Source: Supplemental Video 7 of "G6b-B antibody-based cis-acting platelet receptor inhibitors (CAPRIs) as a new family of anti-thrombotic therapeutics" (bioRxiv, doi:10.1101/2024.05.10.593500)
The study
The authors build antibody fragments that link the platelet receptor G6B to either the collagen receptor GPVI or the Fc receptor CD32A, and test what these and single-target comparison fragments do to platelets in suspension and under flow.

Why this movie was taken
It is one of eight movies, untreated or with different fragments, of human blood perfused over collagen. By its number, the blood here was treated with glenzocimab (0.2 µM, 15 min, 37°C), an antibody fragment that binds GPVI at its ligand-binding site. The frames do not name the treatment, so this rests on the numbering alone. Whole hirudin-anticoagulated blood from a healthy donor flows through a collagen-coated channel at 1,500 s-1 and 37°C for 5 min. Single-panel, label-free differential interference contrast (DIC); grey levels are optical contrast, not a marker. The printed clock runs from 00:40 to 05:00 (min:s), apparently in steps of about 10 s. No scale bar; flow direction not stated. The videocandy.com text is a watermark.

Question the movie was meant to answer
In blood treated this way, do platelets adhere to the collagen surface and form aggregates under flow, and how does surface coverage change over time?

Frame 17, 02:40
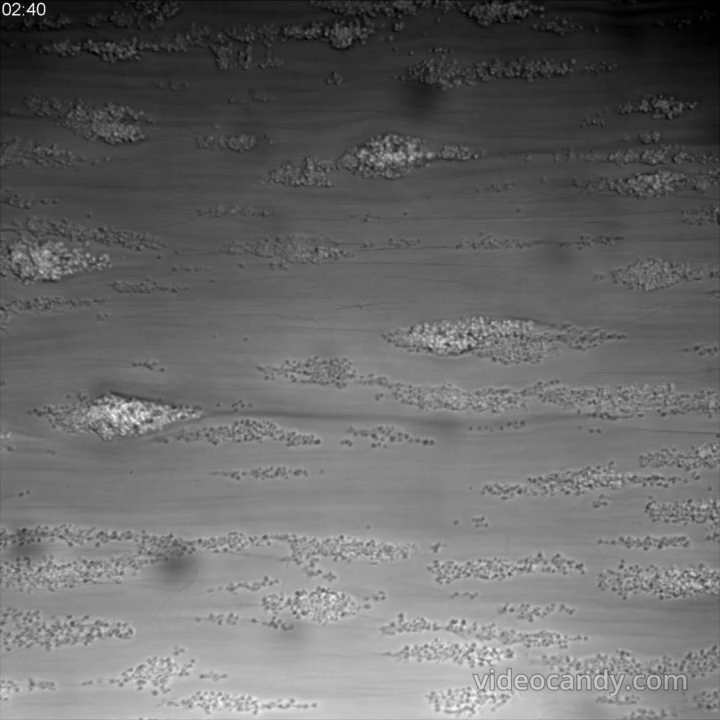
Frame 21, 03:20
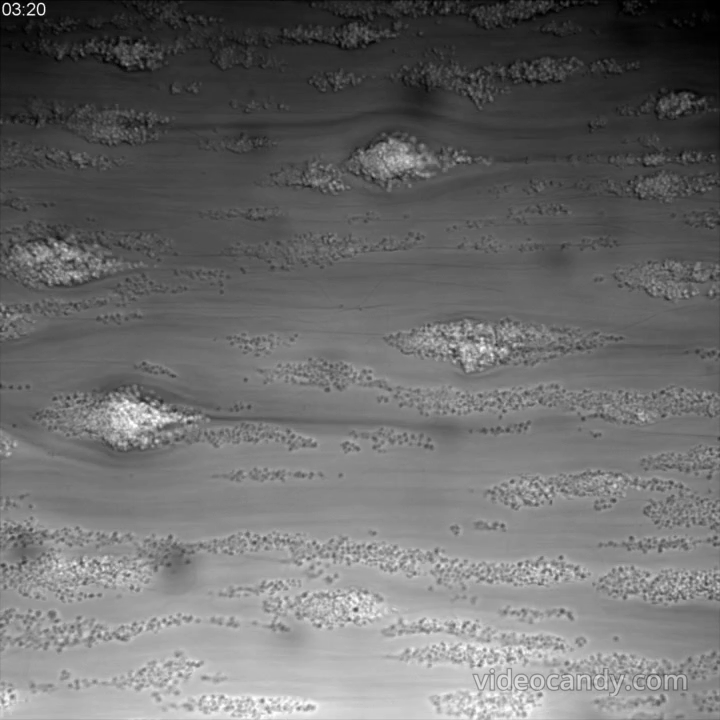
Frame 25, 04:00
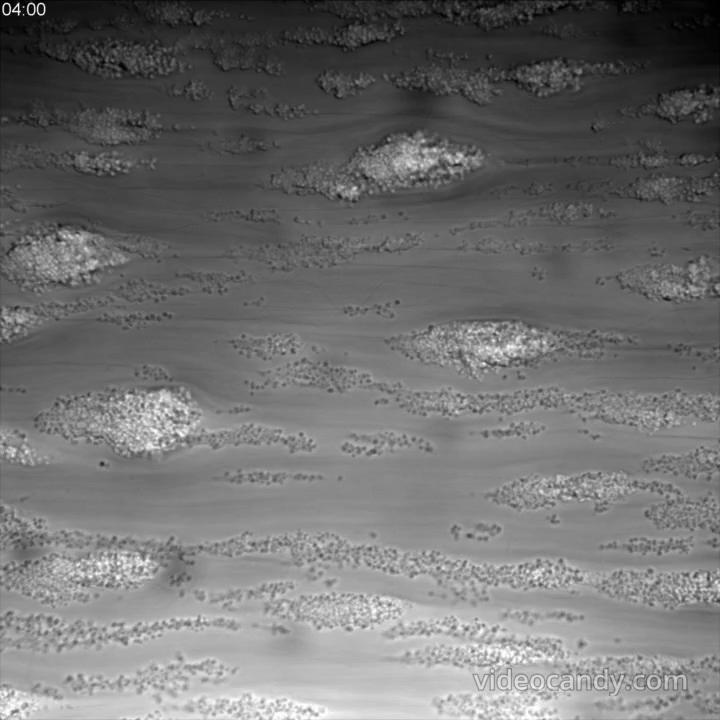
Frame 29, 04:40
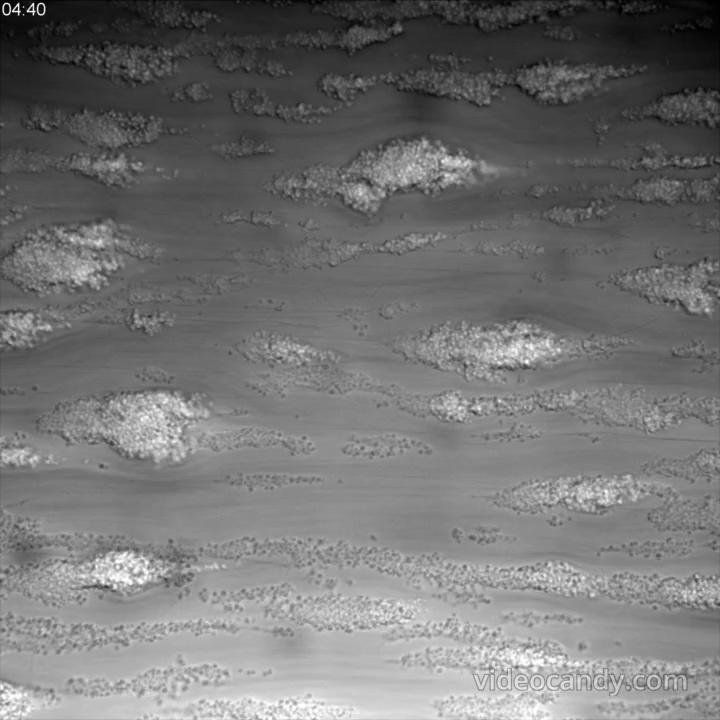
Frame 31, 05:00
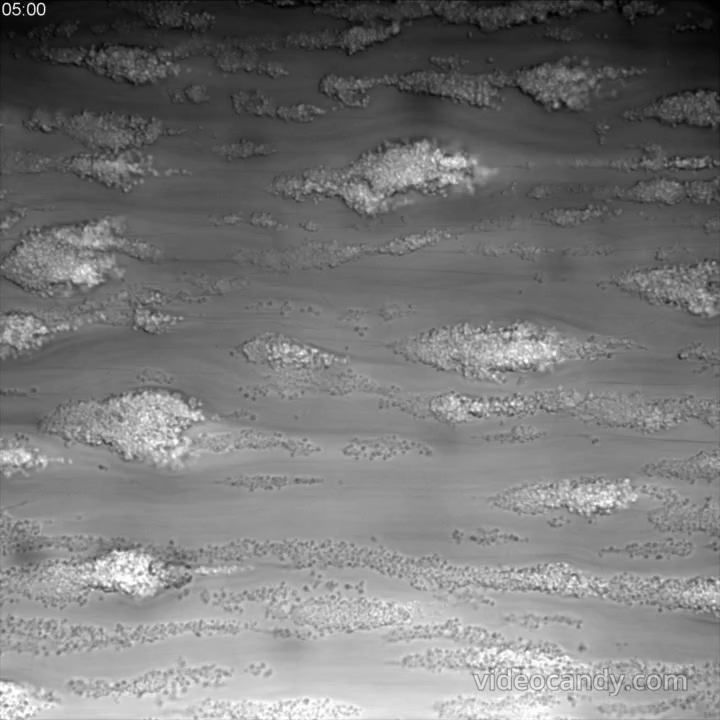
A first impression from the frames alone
Two platelet clusters founded within about 40 s have opposite fates: one stalls, one becomes a mound. Seen: a cluster starts beside the raised left aggregate at about 02:10 with one or two platelets, reaches roughly eight to ten by about 03:20, then hardly changes to 05:00. A cluster founded further downstream at about 02:40-02:50 passes twenty cells within 10-20 s and is a compact mound by 05:00. The younger cluster overtakes the older one, so time on collagen is not what limits growth. Inference: a tall neighbour may suppress a cluster on its flank by deflecting platelet-rich streamlines or taking up arriving platelets, or the two collagen or VWF patches may differ. The contrast is clear; the cause is a guess.

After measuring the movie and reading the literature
Neighbouring platelet clusters founded together, growing very differently
On a collagen surface under flowing blood, two platelet clusters (one pair, one movie) that each began with a platelet or two in the same 10-second frame ended about fourfold different in area, and among 36 clusters in that field neither starting time nor closeness to a big clump predicted size.

Platelets in flowing blood settle on collagen as single cells, and some pioneers recruit others into raised aggregates. The first reader described two small clusters near one tall aggregate: an older one that stalled and a younger one that overtook it. I checked this after removing a slow stage drift.

The cause could not be tested. Collagen, VWF and local flow were not imaged, so what follows separates what is seen from what is guessed.

Seen: the difference in outcome is real in this one pair. Cluster A, beside the upper flank of the aggregate, starts with one or two platelets at 02:10, counts about seven at 02:50, and spreads little after 03:20, at roughly 800-870 pixels of texture. Cluster B, downstream, goes from five or six platelets at 02:50 to about twenty at 03:20 and is a bright mound of about 3,400 pixels at 05:00.

Seen: the founding order is not as stated. B's pioneer is visible at 02:10, in the same frame as A's first platelets. It stood alone for about 30 seconds before neighbours arrived. This pair does not show a younger cluster overtaking an older one.

Does position explain the fates? Among 36 isolated founders in this movie, size 100 seconds later ranged from nothing to 1,589 pixels, unrelated to founding time (rho -0.08) or distance from the nearest large aggregate (rho 0.06). Of 28 founders followed late, 22 had nearly stopped spreading: 14 of 16 near a large aggregate and 8 of 12 far from one (p 0.35). B is one of six exceptions.

Several measurements pull the other way. No flank founder passed 500 pixels (0 of 9, against 9 of 27 others, p 0.076), though flank medians are no lower. A's plateau falls as the aggregate's edge advances, although A had slowed before that. In the GPVI scFv movie, closeness goes with smaller size; in untreated blood the trend is opposite and age matters; the two bispecific movies show neither. Fibril-like lines are at least as clear under A as under B.

Inferred: ordinary variation between collagen sites, plus chance in when recruitment takes off, is the most likely reading, at about even odds. A contribution from the tall neighbour to A's stall remains possible.

The preprint passages and the collagen figures (6A, 6B) report coverage and volume, not cluster histories. The nearest paper opened, PMC12960359, already describes scattered, heterogeneous aggregation on collagen; coating density and limited growth at arterial shear are also known. What is left is one well-documented pair and a within-field check.

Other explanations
1) Suppression by the tall neighbour (about 25% as a contributor for cluster A; about 10% as a general rule in this field). For: A's area stops rising at f21-22 as the raised aggregate's upper edge moves from y 412 (f20) to 395 (f24); flow lines bend round the aggregate; a weak upper limit on flank founders (0 of 9 above 500 px, p 0.076); Video 6 trend. Against: A had already slowed before that expansion (535, 577, 485 px at f18-20); flank medians are not lower (398 v 325 px, p 0.97; 376 v 334 and 204 v 195 at other thresholds); 4 of 12 flank founders exceed 500 px at threshold 0.03; Video 6 flank test p 0.086, Videos 2 and 3 null; Video 1 distance trend is opposite; 8 of 12 far founders also plateau.
2) Visible-area plateau while A grows in height (about 5%): A stays grey and apparently single-layered at f31, B is bright; height was not measured.
3) Drift, focus or segmentation artefact (under 3% for the A-B contrast): visible by eye after registration.
4) Age effect for this pair: rejected, same founding frame.
The rest is undecided.

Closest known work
Nearest opened: PMC12960359 (keyword passages), which describes scattered, heterogeneous platelet adhesion and aggregation seen experimentally on collagen- and VWF-coated surfaces and models it with stochastic bonds. Same: uneven patterns on nominally uniform coats. Left as new: only the per-cluster history of one pair and the within-field check of age and distance; no new mechanism.
PMC7037340 (opened, passages): number and area of thrombi depend on collagen coating concentration. Differs: endpoint averages.
PMC6627598 (opened, passages): at 1,800 s-1 many small thrombi, with greater limits on thrombus growth than on adhesion. Differs: no per-cluster fate or neighbour test in the passages read.
PMC4682839 (opened, passages): shear experienced by platelets near a thrombus. Relevant to the deflection idea; no neighbour-cluster fate in the passages read.
PMC8827456 (not opened; search abstract): single-platelet-resolution model of thrombus growth.

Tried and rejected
Founding-time effect in the main field (none, n=36). Distance to a large aggregate at thresholds 0.03, 0.035 and 0.045 (none). Flank-only comparison (medians equal; weak upper-limit hint that depends on threshold and cut-off). Fibril visibility under A and B before founding (does not favour B). Limits: the tracker splits some clusters (B's downstream half got separate labels), so areas are approximate and large clusters are understated; the null tests have modest power; one field per movie; treatment known only by video number; pixel size of the main movie not given.

